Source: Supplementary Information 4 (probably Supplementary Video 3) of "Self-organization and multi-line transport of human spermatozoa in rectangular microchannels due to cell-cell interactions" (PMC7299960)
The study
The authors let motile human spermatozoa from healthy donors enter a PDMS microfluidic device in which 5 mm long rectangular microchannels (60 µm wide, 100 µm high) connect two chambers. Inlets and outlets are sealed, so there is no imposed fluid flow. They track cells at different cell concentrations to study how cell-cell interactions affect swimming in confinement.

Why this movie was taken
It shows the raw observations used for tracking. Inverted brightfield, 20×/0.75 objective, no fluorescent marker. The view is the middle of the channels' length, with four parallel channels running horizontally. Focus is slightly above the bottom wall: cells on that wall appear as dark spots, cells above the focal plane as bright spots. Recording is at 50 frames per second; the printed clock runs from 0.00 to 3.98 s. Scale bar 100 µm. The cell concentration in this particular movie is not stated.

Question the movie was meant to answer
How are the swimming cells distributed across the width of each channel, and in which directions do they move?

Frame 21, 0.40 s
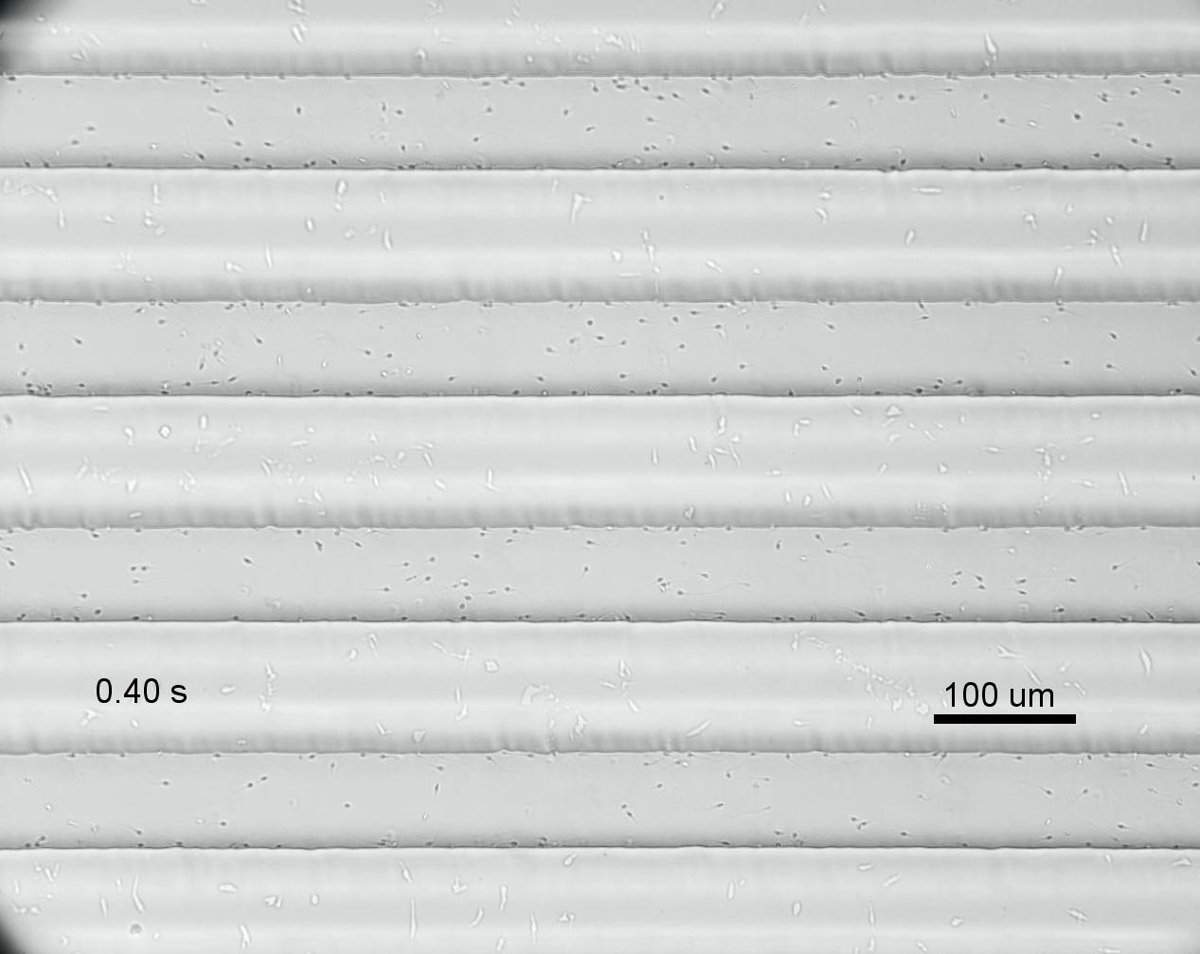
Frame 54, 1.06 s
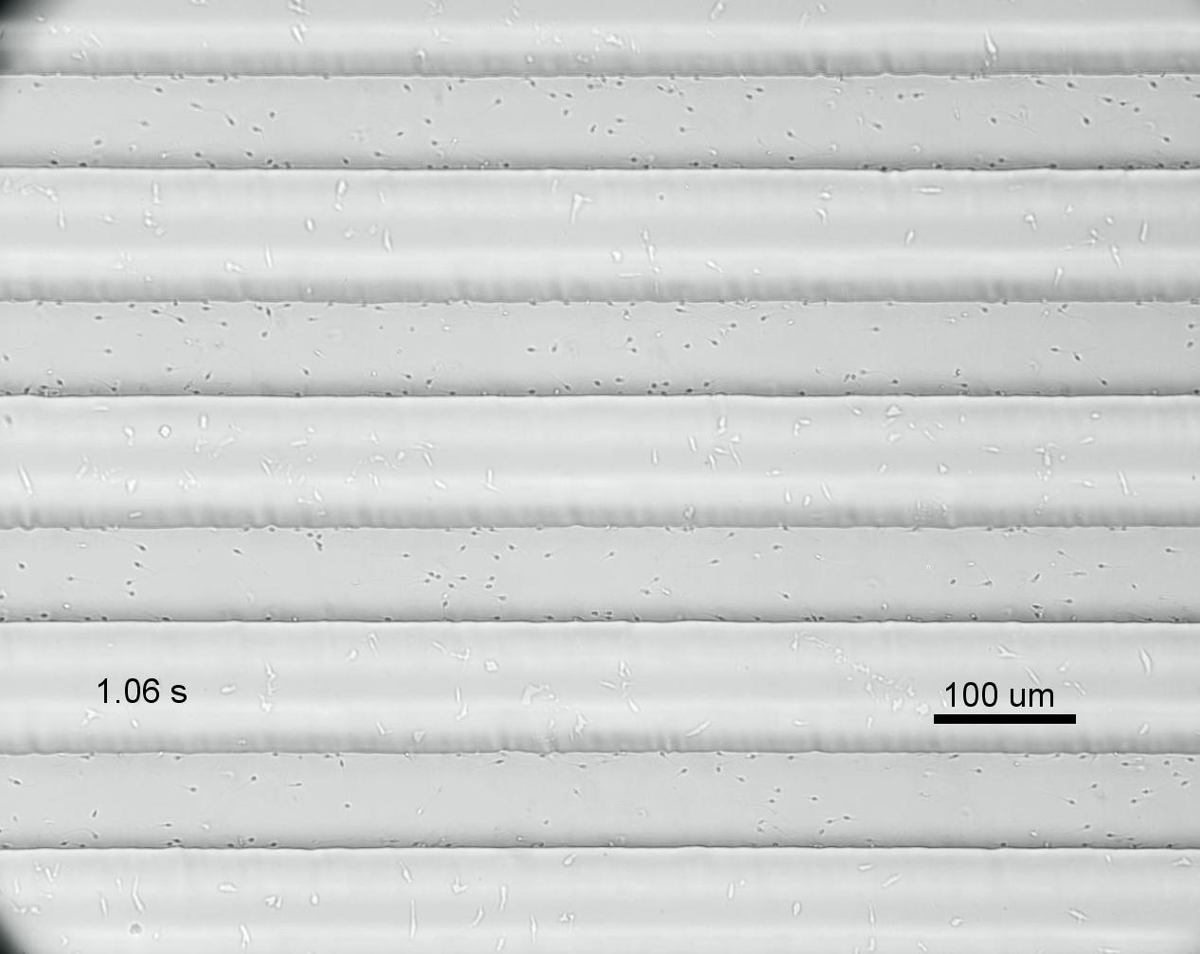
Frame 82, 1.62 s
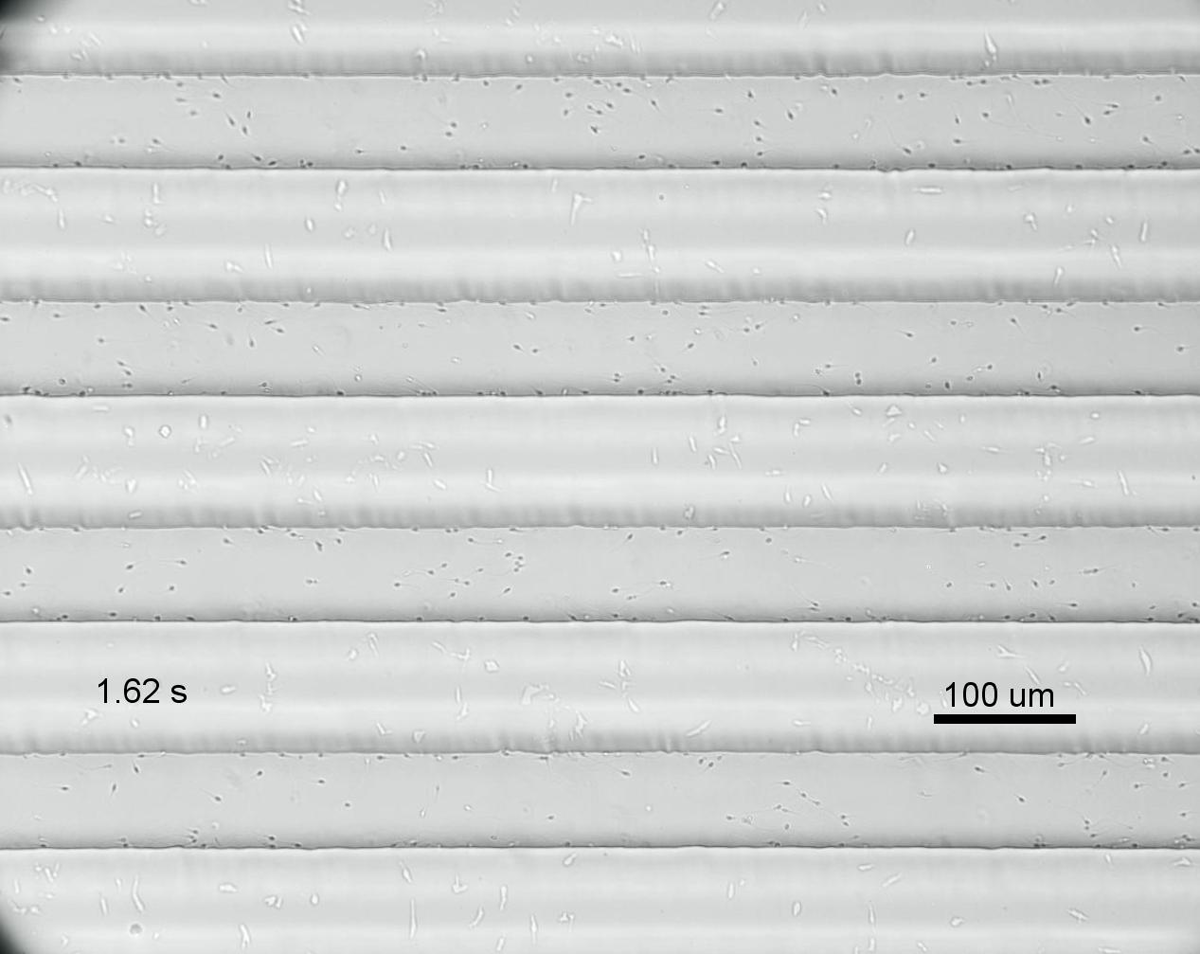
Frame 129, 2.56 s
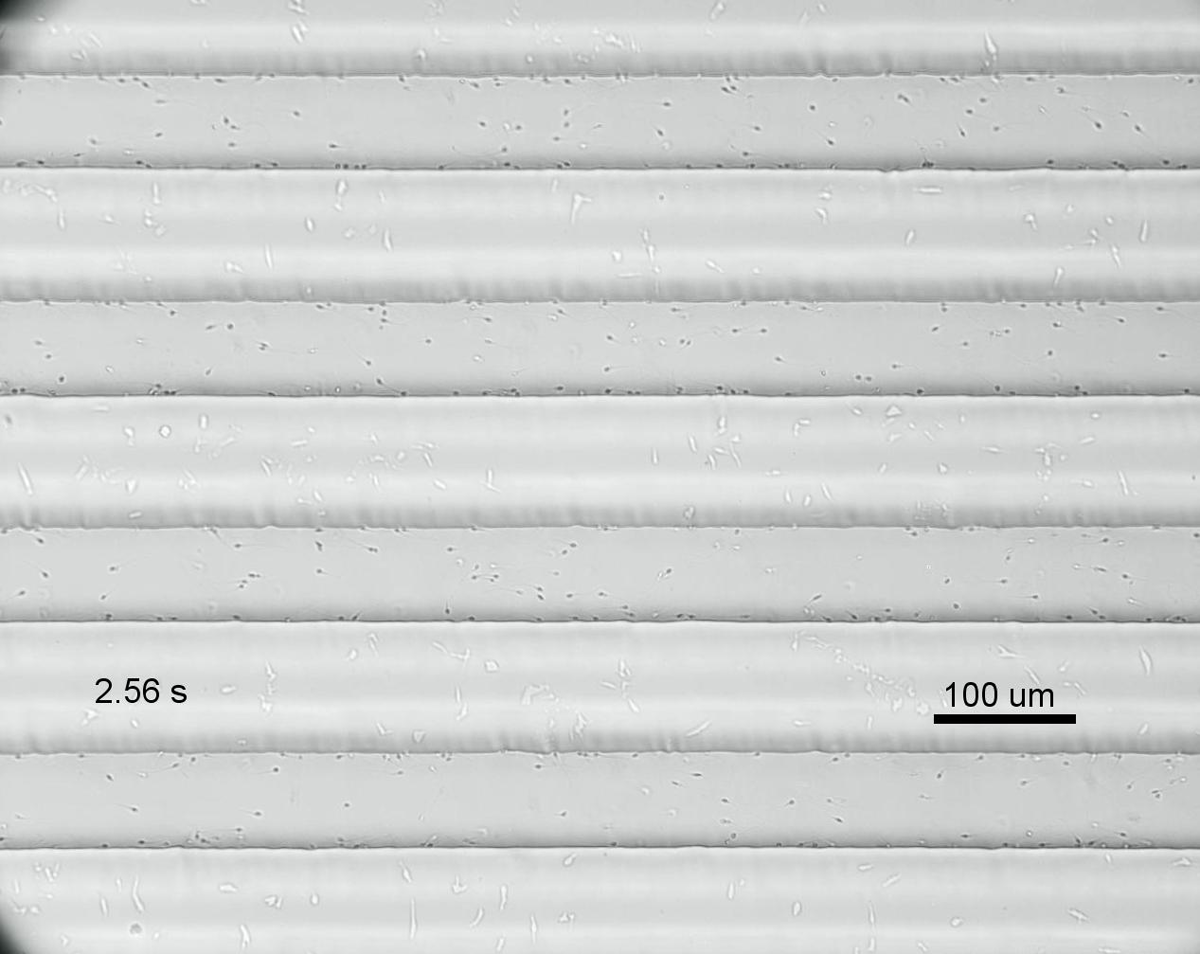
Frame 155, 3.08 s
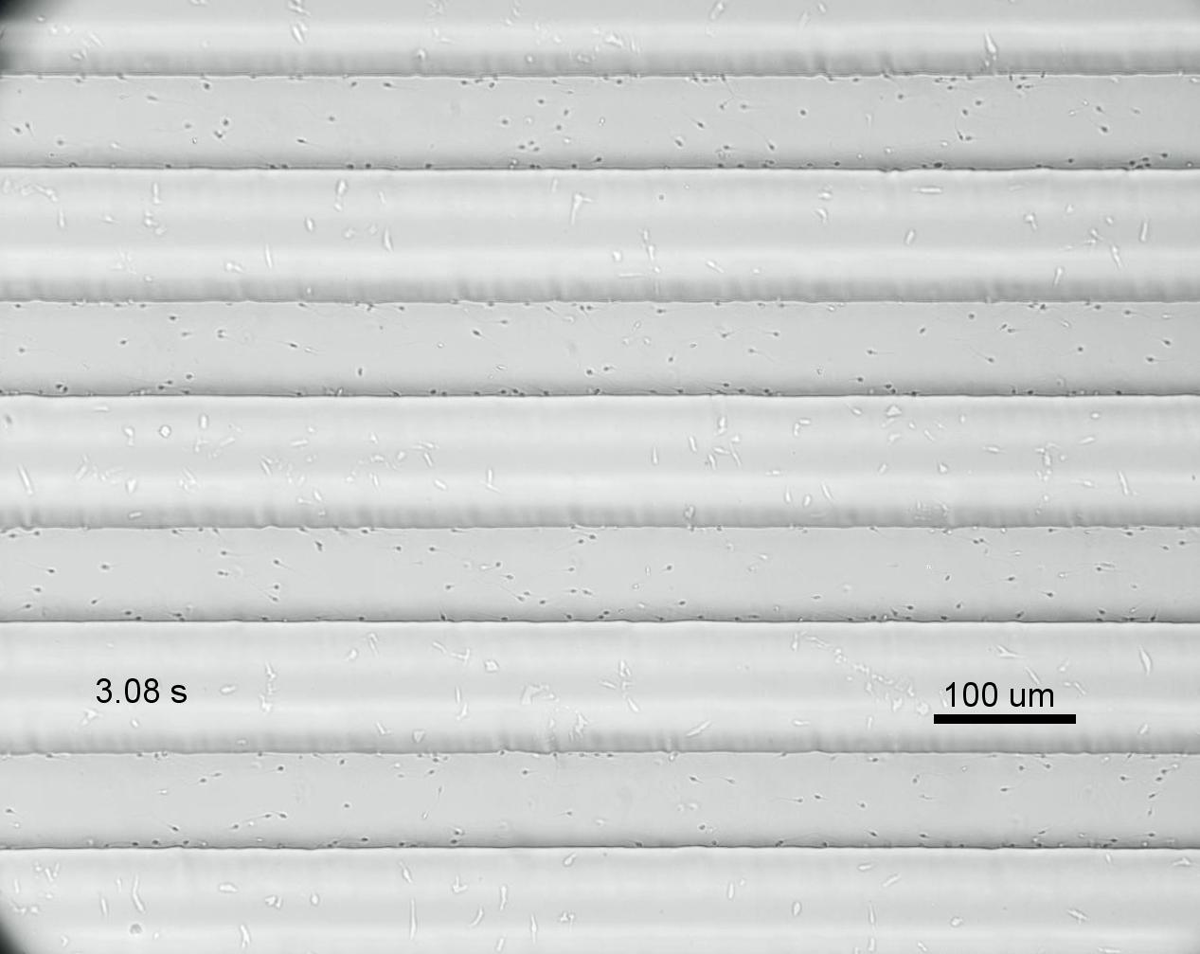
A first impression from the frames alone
In opposing encounters the minority-heading sperm is the one that yields and leaves the wall. Seen (counts in the notes): the cell with the wall on its left ended more than 2 µm farther out in 14 of 32 encounter histories, against 4 of 35 for the oncoming cell; away from encounters, outward moves were under a tenth. At 1.62 s one such departure is followed while it happens. Inference: corner attachment is weaker for one heading, so a neighbour's push dislodges that cell selectively, an asymmetric right-of-way. This is a cell-cell interaction that changes the cross-channel distribution, which is the study's topic. The histories are few and not fully independent, and contact is unresolved.

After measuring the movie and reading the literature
Left-wall sperm may yield more when meeting
When two human sperm swimming along a channel wall met head-on in this movie, only the one with the wall on its left left the wall in 32 of 104 followed pairs against 16 of 104 for its opponent, but much of that excess came from one wall and the source paper already states the effect.

Human sperm crowd into the corners of these channels. At most walls most of them swim with the wall on their right, and a minority comes the other way with the wall on its left. The first reader noticed that in head-on meetings the minority cell tends to give way. Tracking finds the same direction, with a smaller effect and a weaker footing than the reader reported.

The main weakness comes first. Much of this movie's excess comes from one wall, the top of channel 3. Without it the counts are 30/107 against 23/102 and the heading effect is not resolved (interaction 0.085, CI -0.05 to 0.23). Isolated encounters give only 12 against 8 in 50 pairs. Using each cell once, the main movie gives 16 against 8, p=0.15.

Over all walls, I tracked dark heads after median subtraction, checked them against the pictures and found 151 encounters. The wall-on-left cell had moved out by more than 2 µm in 39/124, the oncoming cell in 23/122. In 104 fully followed pairs, only the wall-on-left cell left in 32 and only its opponent in 16. Matching starting distance gave 15 against 6 in 39 pairs. Mosaics show such events.

The neighbour clearly matters. Cells starting near the wall and meeting nobody left in 3/94 (wall-on-left) and 36/480 (wall-on-right); in encounters, 25/90 and 16/103. The larger rise for wall-on-left cells is resolved over all walls only. MOESM3 leans the same way, 11 against 3 discordant pairs, p=0.06. MOESM2 has five pairs and cannot test it.

The cause is untested. Contact, tails, depth and head tilt are not resolved, and swimming side stands in for turning type. Being outnumbered remains possible: local counts did not predict departures, but at the one wall where wall-on-left cells were the local majority there was no bias, 3/19 against 5/16.

The source paper already concludes that left-turning cells are 'pushed out of the corner more frequently', and its Fig 3d shows such an event. Fig 4 supports the instability by another route. I found no per-encounter counts in its text or four figures; the supplementary figure images could not be opened. The nearest other paper opened, on bull sperm in corners, gave only corner accumulation in the passages read. What is left is a modest number for the paper's own mechanism, not a new finding.

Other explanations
1) One busy wall or chance. For: loss of the resolved effect without channel 3 top. Against: MOESM3 11 v 3 and all one-use subsets keep the sign. About 25%.
2) Being outnumbered, not handedness. For: at channel 4 bottom, the wall where wall-on-left cells are the local majority (10.6 v 8.1), 3/19 v 5/16, no bias. Against: local counts do not predict leaving, and wall-on-left cells with the local advantage left in 8/27 v 14/72 for wall-on-right cells with the same advantage. Not separable with these numbers. About 20%.
3) Serial encounters: minority cells meet more opponents. For: isolated encounters in main are only 12 v 8. Against: MOESM3 isolated 6 v 2. Contributes in part; about 20%.
4) Starting farther out. It raises the risk (main 0.34, CI 0.04 to 0.67), but matched starts still give 15 v 6 of 39. About 5%.
5) Tracking loss or identity swaps. Losses are equal (27 v 29 of 151 at 300 ms) and the mosaics show real heads crossing; crowded cases are ambiguous. About 5%. These overlap and need not sum to one.

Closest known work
PMC7299960 (opened, source): same claim and one example event; no encounter counts found. PMC4876399 corner swimming of bull sperm (opened, passages only): corner accumulation; the passages contain no head-on encounters or heading-dependent ejection. Abstracts only: PMC4448824 (sperm scattering by a backstep, not by cells), PMC10300678 (theory of symmetric squirmer encounters near walls), PMC13078776 (E. coli chirality and side preference in lanes). Left as new: only per-encounter counts with an encounter-free comparison.

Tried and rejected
Local same/opposing counts and the two speeds did not predict outcome. Start distance, threshold, lag and tracking loss do not explain the bias. Dropping channel 4 bottom strengthens it (36/105 v 18/106; interaction 0.20, CI 0.06 to 0.34), but dropping a contrary wall is not evidence; dropping channel 3 top removes the resolved effect. Of wall-on-left yielders followed at least 0.6 s, 21/26 went >8 µm out and 4/26 came back within 1 µm; wall-on-right 4/9 and 4/9, too few to compare. Tests not possible here: the full 5000-frame recordings, 500 fps contact imaging, and supplement figure images.

